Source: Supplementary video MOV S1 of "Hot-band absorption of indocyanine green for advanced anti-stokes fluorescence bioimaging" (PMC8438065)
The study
The authors examine the near-infrared anti-Stokes fluorescence (emission at a shorter wavelength than the excitation) of indocyanine green (ICG), a clinically approved dye, and test its use for imaging in living mice and rats.

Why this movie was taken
It belongs to the brain blood vessel imaging. An anaesthetised female ICR mouse with a cranial window received ICG intravenously (5 mg/mL, 250 µL). The brain was filmed with a home-built wide-field microscope, 25x water immersion objective, 915 nm continuous laser excitation, 800-900 nm emission. Single greyscale panel: brightness reports ICG fluorescence, and the branching bright structures are brain blood vessels. Being wide-field, the image also includes out-of-focus light. The paper gives 30 ms exposure and about 33 frames per second for this type of recording; whether the file keeps that rate is not stated. No clock or scale bar is visible in the frames supplied.

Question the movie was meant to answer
What, if anything, can be seen changing position inside the brain vessels over time, and can its direction and speed be followed in individual vessels?

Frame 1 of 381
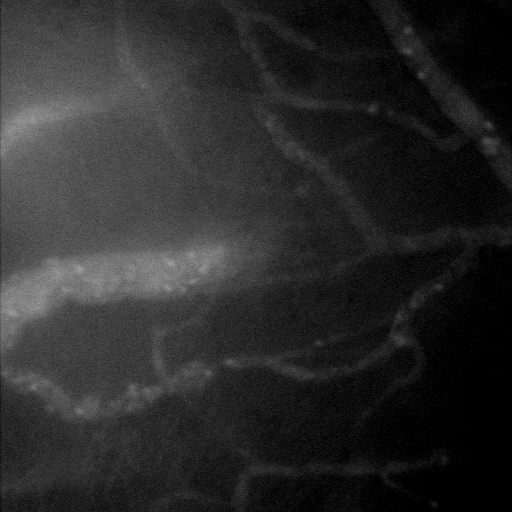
The mouse cortex is fed by arterioles on its surface and drained by venules, with capillaries linking the two through the tissue. ICG is known to bind plasma proteins, chiefly albumin, so it normally stays in the bloodstream behind the tight junctions of the brain endothelium until the liver clears it. Red cells exclude the dye, so they should travel as dark gaps in labelled plasma. The recording asks whether anything inside these vessels can be followed well enough to give blood's direction and speed.

At this moment the network is filled with ICG: wide trunks, mid-sized branches and fine, probably capillary-sized vessels all carry signal. The dye is uneven within them. Bright puncta dot the broad vessel on the left, the winding vessel below it and the trunk at upper right, while a few sit singly in thin branches. They may be dye-rich plasma between red cells, dye-carrying cells such as leukocytes, or ICG-protein aggregates; one frame cannot decide. The haze around the large left-hand vessels is probably out-of-focus vessel light rather than leakage, since vessel edges elsewhere stay distinct. Flow, its direction and arteriole or venule identity remain unknown until the puncta can be tracked.

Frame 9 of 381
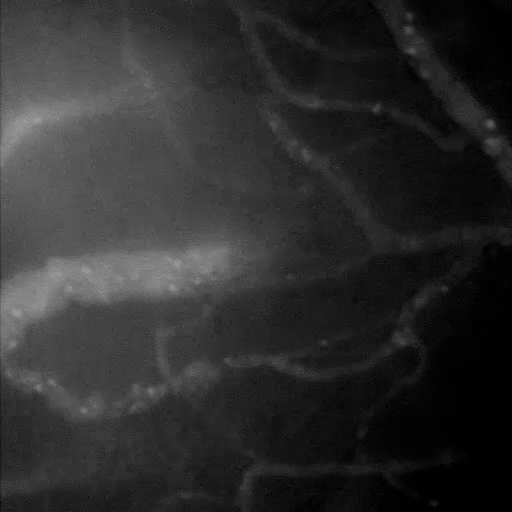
The vessels contain both held material and moving blood. Many bright puncta keep station: the cluster in the upper-right trunk and the single spot in the neighbouring thin branch move only as the whole tissue shifts sideways and starts to settle back. That shared displacement is probably a body movement such as breathing, not flow. Leukocytes adhering to endothelium, or ICG held by wall or perivascular cells, fit these fixed spots better than dye-rich plasma.

Blood is visibly moving in one place. In the segment that joins the right-hand descending vessel to the winding vessel, a bright patch slides toward the winding vessel by about a third of the segment's width per frame, in frame after frame, after the tissue shift is allowed for. It is probably a dye-rich stretch of plasma between cells, so direction can be read there. Real speed cannot, because there is no scale bar. Flow in the other vessels is not yet clear.

A fainter spot shows up in the fine lower-right branch and then stays put; it may have arrived there or simply come into focus.

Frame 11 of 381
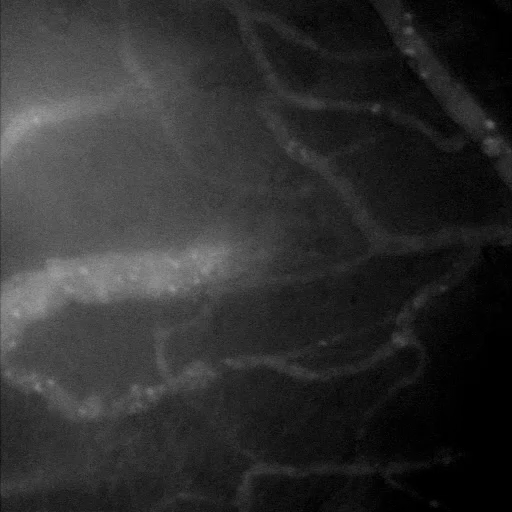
Blood seems to keep moving past ICG-bright spots that stay fixed. The upper-right trunk cluster, the spot in the neighbouring branch and several in the winding vessel keep their places, while the bright patch in the segment leading into the winding vessel goes on advancing the same way as before. Three frames are too few to give a speed. In the broad left-hand vessel some spots persist. The fine speckle between them changes, but it shifts in no consistent direction, so noise and compression explain it at least as well as flow.

In the central oblique branch, a held spot near the upper end drops sharply as a darker patch lies over that site. A dye-excluding cell or cell cluster crossing there would do this, though a focus change is not ruled out. One dimming gives no direction.

The spot in the fine lower-right branch dims in place, so its earlier appearance need not have been an arrival; a focus change explains both.

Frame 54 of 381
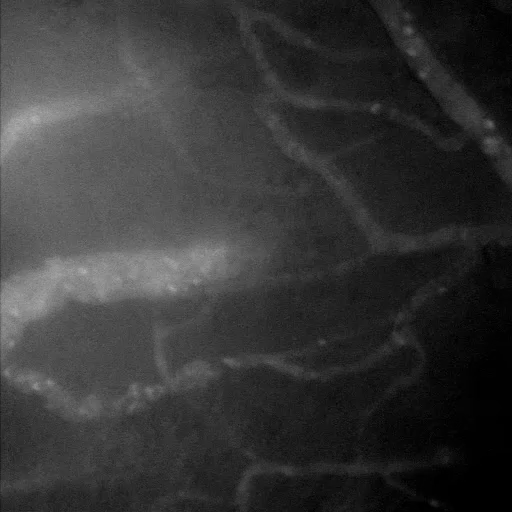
Single dye-excluding bodies now reveal flow in the broad left-hand vessel. A small dark body, clearly narrower than the vessel, crosses it in about a dozen frames early in this interval. It runs from the end that fades into blur toward the bend at the field edge, moving roughly a third of the vessel's width per frame. It is probably a leukocyte or a clump of red cells seen as a shadow in labelled plasma. In the segment leading into the winding vessel, bright and dark patches keep travelling toward that vessel.

The cortex also lurches sideways three times, irregularly and further than the earlier shift. The fixed ICG spots ride with it, still wall-held or stuck. Several others brighten in place near the extremes of these lurches: two in the fine vessel descending toward the lower horizontal branch, one just past the central junction and one at the oblique branch's side twig. This points to held objects swinging through focus rather than dye-rich blood passing by. The lower-right branch's spot dims at the lurches and returns to the same place.

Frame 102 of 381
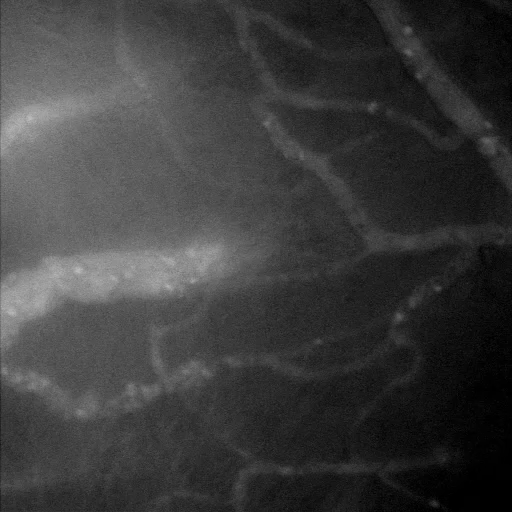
Dark bodies passing down the central oblique branch give its flow a direction. A pair of them, probably leukocytes or red-cell clumps that exclude ICG, enters the upper end soon after a fast recoil of the tissue and travels in close company toward the central junction. They cover about half a vessel width per frame at first and about a fifth by the end of the interval, so blood there slows as the tissue relaxes. Earlier, a patch travels along the lower horizontal branch, away from its bend, at roughly one vessel width per frame.

The ICG-bright spots hold their places meanwhile, several keeping their spacing in the broad left-hand vessel. Whether they are adherent leukocytes, dye-loaded wall cells or stuck aggregates remains undecided. Spots in the right-hand descending vessel strengthen in place.

At the recoil the signal of the whole field, vessels and the tissue between them alike, steps up within a few frames and does not fall back. Such a general rise is not a dye front arriving in particular vessels; its cause is not shown.

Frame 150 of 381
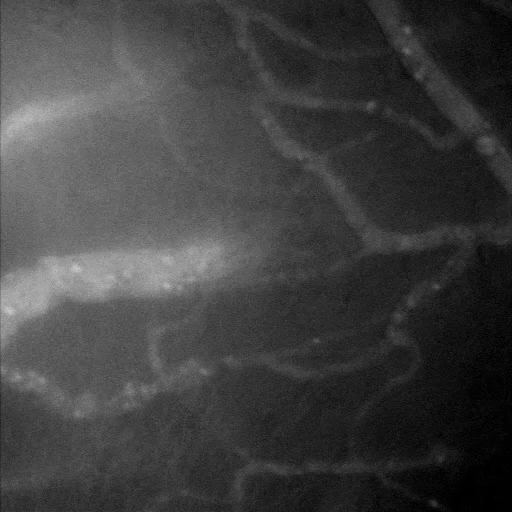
Blood keeps carrying dye-excluding bodies down the oblique branch and out along the trunk beyond the central junction. In the trunk, dark patches move away from the junction toward the field edge, at about a sixth of its width per frame on average. Late in the interval a large elongated dark body enters the oblique branch from its upper end and reaches the side twig. It is too long for a single round cell and may be a red-cell clump or a deformed leukocyte. Through the segment into the winding vessel, patches still travel toward that vessel.

The wall-held ICG-bright objects remain lodged. The upper-right trunk's round body keeps its place through a fast recoil midway. It looks about one and a half times as wide as the finest vessels, which fits a leukocyte or a dye-loaded wall or perivascular cell better than a small aggregate, although blur could enlarge it.

A smaller spot beside it brightens at the recoil, then fades without travelling, as a held object moving in depth would. The whole field's signal also steps up again at the recoil.

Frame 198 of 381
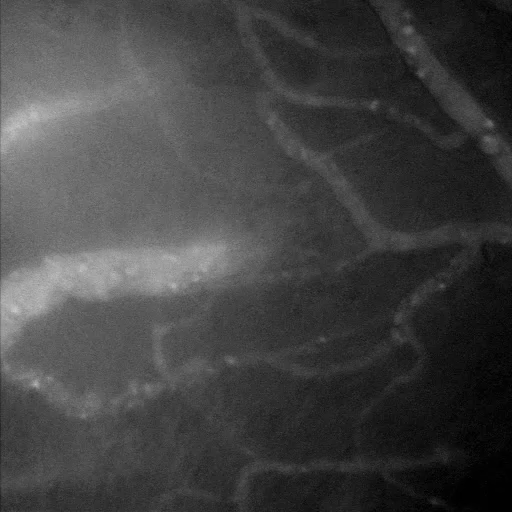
The cortex rocks with a body rhythm, and blood flow surges with it. The elongated dark body that reached the oblique branch's side twig creeps on by about a tenth of a vessel width per frame, then jumps ahead several times faster as the tissue recoils, and arrives at the central junction. An elongated body then appears just past the junction, probably the same one, and moves along the trunk toward the field edge, slowing again. It passes without being caught on the vessel wall.

The small ICG spot beside the upper-right trunk's round body brightens at this recoil, dims as the tissue settles and drifts, and brightens in the same place at the next. It is probably a held object carried in and out of focus. The rhythm repeats after about a second if the recorded rate was kept, plausible for slow breathing under anaesthesia.

The round body and the spot in the neighbouring branch stay put. Spots at both ends of the winding vessel strengthen without travelling.

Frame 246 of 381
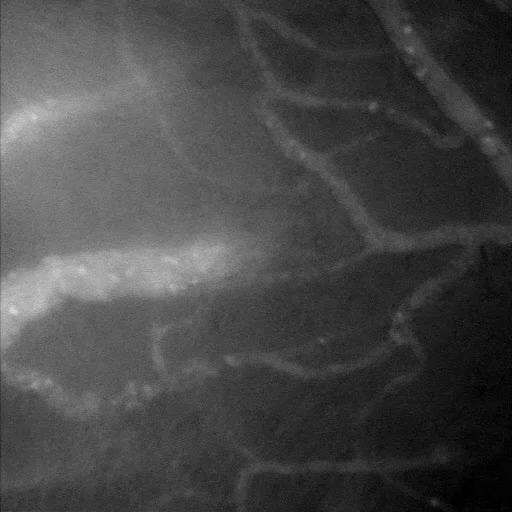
The trunk beyond the central junction is dividing its blood. The elongated dark body in it passes the origin of the right-hand descending vessel and leaves at the field edge, while other dark patches enter that descending vessel and run down it. From there bright and dark patches continue through the connecting segment toward the winding vessel. Flow therefore runs from the oblique branch into the trunk and, in part, on into the winding vessel. A trunk that splits downstream would suit an arteriole, but the anatomy in view is too limited to name it.

The tissue drifts sideways, then jumps back within eight frames, and the small spot beside the upper-right trunk's round body fades and brightens in place with it, strengthening the held-object reading. The cycle lasts about 1.1 seconds if the recorded rate was kept, which fits slow breathing.

The round body and the neighbouring branch's spot stay lodged. A bright spot at the winding vessel's low bend keeps losing contrast without moving away. A fine curved vessel beside the oblique branch becomes traceable, so local focus is probably shifting.

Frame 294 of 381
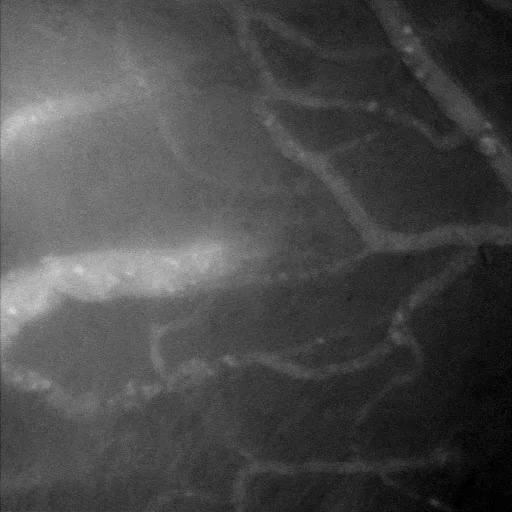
Flow can again be followed body by body. In the broad left-hand vessel a compact dark body, much narrower than the vessel, travels from the blurred end toward the bend at the field edge, covering about a quarter of the vessel's width per frame and slowing slightly. A dye-excluding leukocyte or red-cell clump would look like this. In the segment leading into the winding vessel, one dark patch can be followed along more than half its length at about a quarter of its width per frame. After the fast recoil in this interval, another moves out along the trunk beyond the central junction.

The ICG spot beside the upper-right trunk's round body dims as the tissue drifts, returns in place after the recoil, then fades. Recoils about 39 file frames apart, about 1.1 seconds if the recorded rate was kept, support a breathing-like rhythm.

The spot near the upper end of the oblique branch is at a site where a spot has been held before, so it need not be a pausing cell. The beads along the thin vessel left of the central junction also keep fixed places, so they are not single-file traffic.

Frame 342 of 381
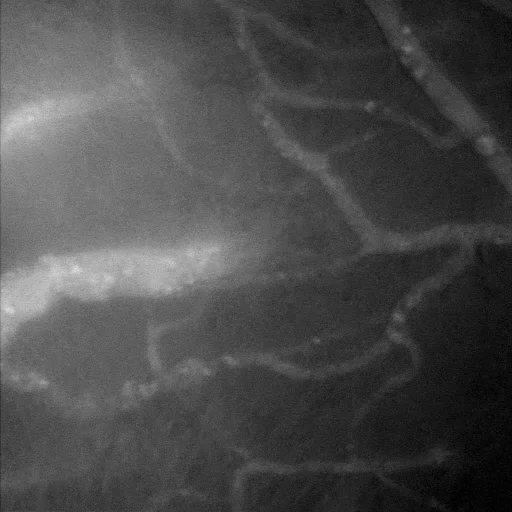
Blood surges after the recoil and then slows, as a dark body in the central oblique branch shows directly. It sets off shortly after the tissue snaps back, covering up to about half a vessel width per frame. It slows steadily to about a tenth as the tissue drifts, and nears the central junction by the end. A bright patch in the segment leading into the winding vessel also slows over the same period, and a further dark body moves along the broad left-hand vessel toward the field edge. Shared slowing in connected vessels suggests a change in driving pressure rather than a local obstruction.

The small ICG spot beside the upper-right trunk's round body again brightens at the recoil and fades in place; the round body and the neighbouring branch's spot stay lodged. The spot near the oblique branch's side twig holds its place while the dark body passes it, so it is probably a held object. The bright site just past the central junction also strengthens around the recoil, which points to focus rather than a passing cell. The whole field brightens by another small step.

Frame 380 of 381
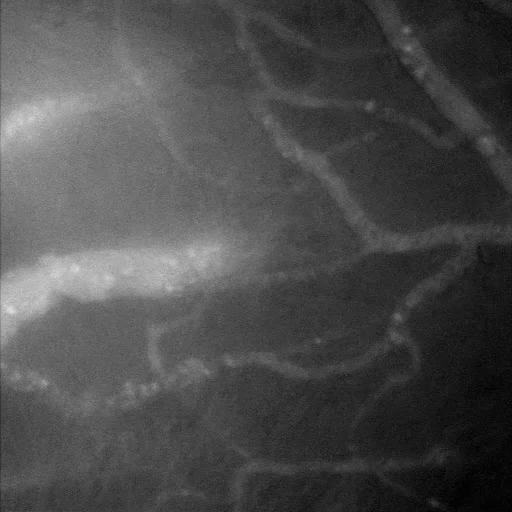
A large dark body now shows flow in the upper-right trunk for the first time. Elongated along the vessel, it enters beyond the lodged round body, passes it and runs the visible length of the trunk toward the opposite field edge in about seven frames, close to one vessel width per frame. It is probably a red-cell clump or deformed leukocyte excluding ICG. The round body and the small spot stay where they are as it goes by, so they are held, at the wall or outside it, while blood moves past.

The tissue recoils about a quarter of the way through. Afterwards dark bodies in the central oblique branch and in the trunk beyond the junction move fast, then slow together to about a tenth of a vessel width per frame. The small spot brightens with the recoil and nearly vanishes in place.

The round body and the neighbouring branch's spot have now stayed lodged for about 10 seconds if the recorded rate was kept. Adherent leukocytes, dye-loaded wall cells or stuck aggregates all still fit. The beads along the thin vessel left of the junction keep the same places.

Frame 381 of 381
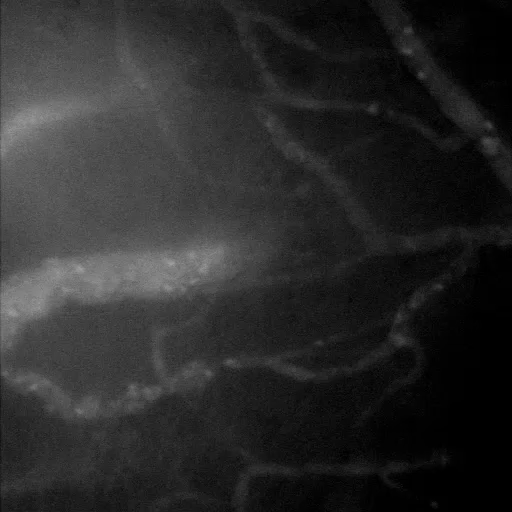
The ICG has not suddenly left the blood: this frame is a near-exact return to the first frame of the file, in brightness, tissue position and the pattern of held spots. The file has looped back, so the dimming says nothing about dye clearance, which takes minutes and could not empty vessels and the haze between them together in one frame.

The apparent changes follow from that jump. The cortex is back at its starting position, the small spot beside the upper-right trunk's round body is clear again, the winding vessel's low bend regains its bright spot and the central oblique branch's side twig is faint. None of these is a new breath, a change of flow or a fresh event in the tissue. The round body, the neighbouring branch's spot and the lower-right branch's spot sit in the same places in vessels in both the first and the last frames, which fits held objects. What they are remains open.

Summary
Blood labelled with ICG moves through this piece of mouse cortex past bright objects that stay put. Dark, dye-excluding bodies and brighter plasma patches travel along at least seven vessel segments. The held objects include the round body in the upper-right trunk and the spot in its neighbouring branch, lodged from frame 1 to 380, about 10 seconds at 33 exposures per second (every tenth file frame repeats the one before). Adherent leukocytes, dye-loaded wall cells or stuck aggregates all fit.

The cortex lurches irregularly until about frame 45. From about frame 80 it repeats a slow drift and fast recoil every 39 file frames or so (about 1.1 seconds), probably breathing. Some held spots brighten and fade with it, and flow surges after each recoil. The whole field also brightens in steps at the recoils, vessels and intervening tissue together. No dye front appears, and the cause is not shown. Frame 381 is a return to frame 1, not physiology.

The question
Yes: blood constituents change position, and direction and relative speed can be followed in several vessels. In the central oblique branch, dark bodies run toward the central junction (frames 82-111, 135-164, 318-348, 352-379). Flow continues out along the trunk (frames 110-143, 169-209, 353-380); part of it turns down the right-hand descending vessel and runs through the connecting segment into the winding vessel. In the broad left-hand vessel dark bodies move from the blurred end toward the bend (frames 13-25, 259-274). In the lower horizontal branch patches move away from its bend (frames 68-79). In the upper-right trunk one body crosses from beyond the round body toward the opposite edge (frames 363-370).

Speeds, in vessel widths per exposure, are about 0.4 falling to 0.1 within each cycle in the oblique branch, 0.2 to 0.1 in the trunk, about 0.35 falling to 0.17 in the connecting segment, a quarter to a third in the broad vessel, and near 1 in the lower horizontal branch and upper-right trunk. Without a scale bar they cannot be given in millimetres per second. No flow could be read in the branch neighbouring the upper-right trunk, the fine descending vessel or the thin vessel left of the junction, whose beads are fixed.

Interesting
First, flow speeds up two- to fourfold just after each recoil, then slows through the cycle in connected vessels. I am confident of the link to tissue motion, less so of breathing as its source. About 57 cycles per minute is slow, but propofol-anaesthetised mice averaged about 70 breaths per minute with wide scatter [PMC8493718]. Cortical flow also pulses with the heartbeat in mice [PMC9191662], which could produce surges if the heart were abnormally slow. Recording respiration and ECG with the movie, and changing ventilation rate, would decide.

Second, what are the held bright objects? I am sure they are held. One study found that ordinary intravenous ICG failed to label leukocytes that entered the retina days later, while a depot injection succeeded [PMC4631782]. That weakens the leukocyte reading slightly, though it does not test minutes after injection. Leukocyte, endothelial and perivascular labels, filmed before and after ICG, would separate them.

Third, the dark bodies are probably leukocytes or red-cell clumps excluding ICG; those in the oblique branch and upper-right trunk are often elongated, that in the broad vessel compact. Confidence in exclusion is high, in identity low. Separately labelled red cells and leukocytes would show which they are.

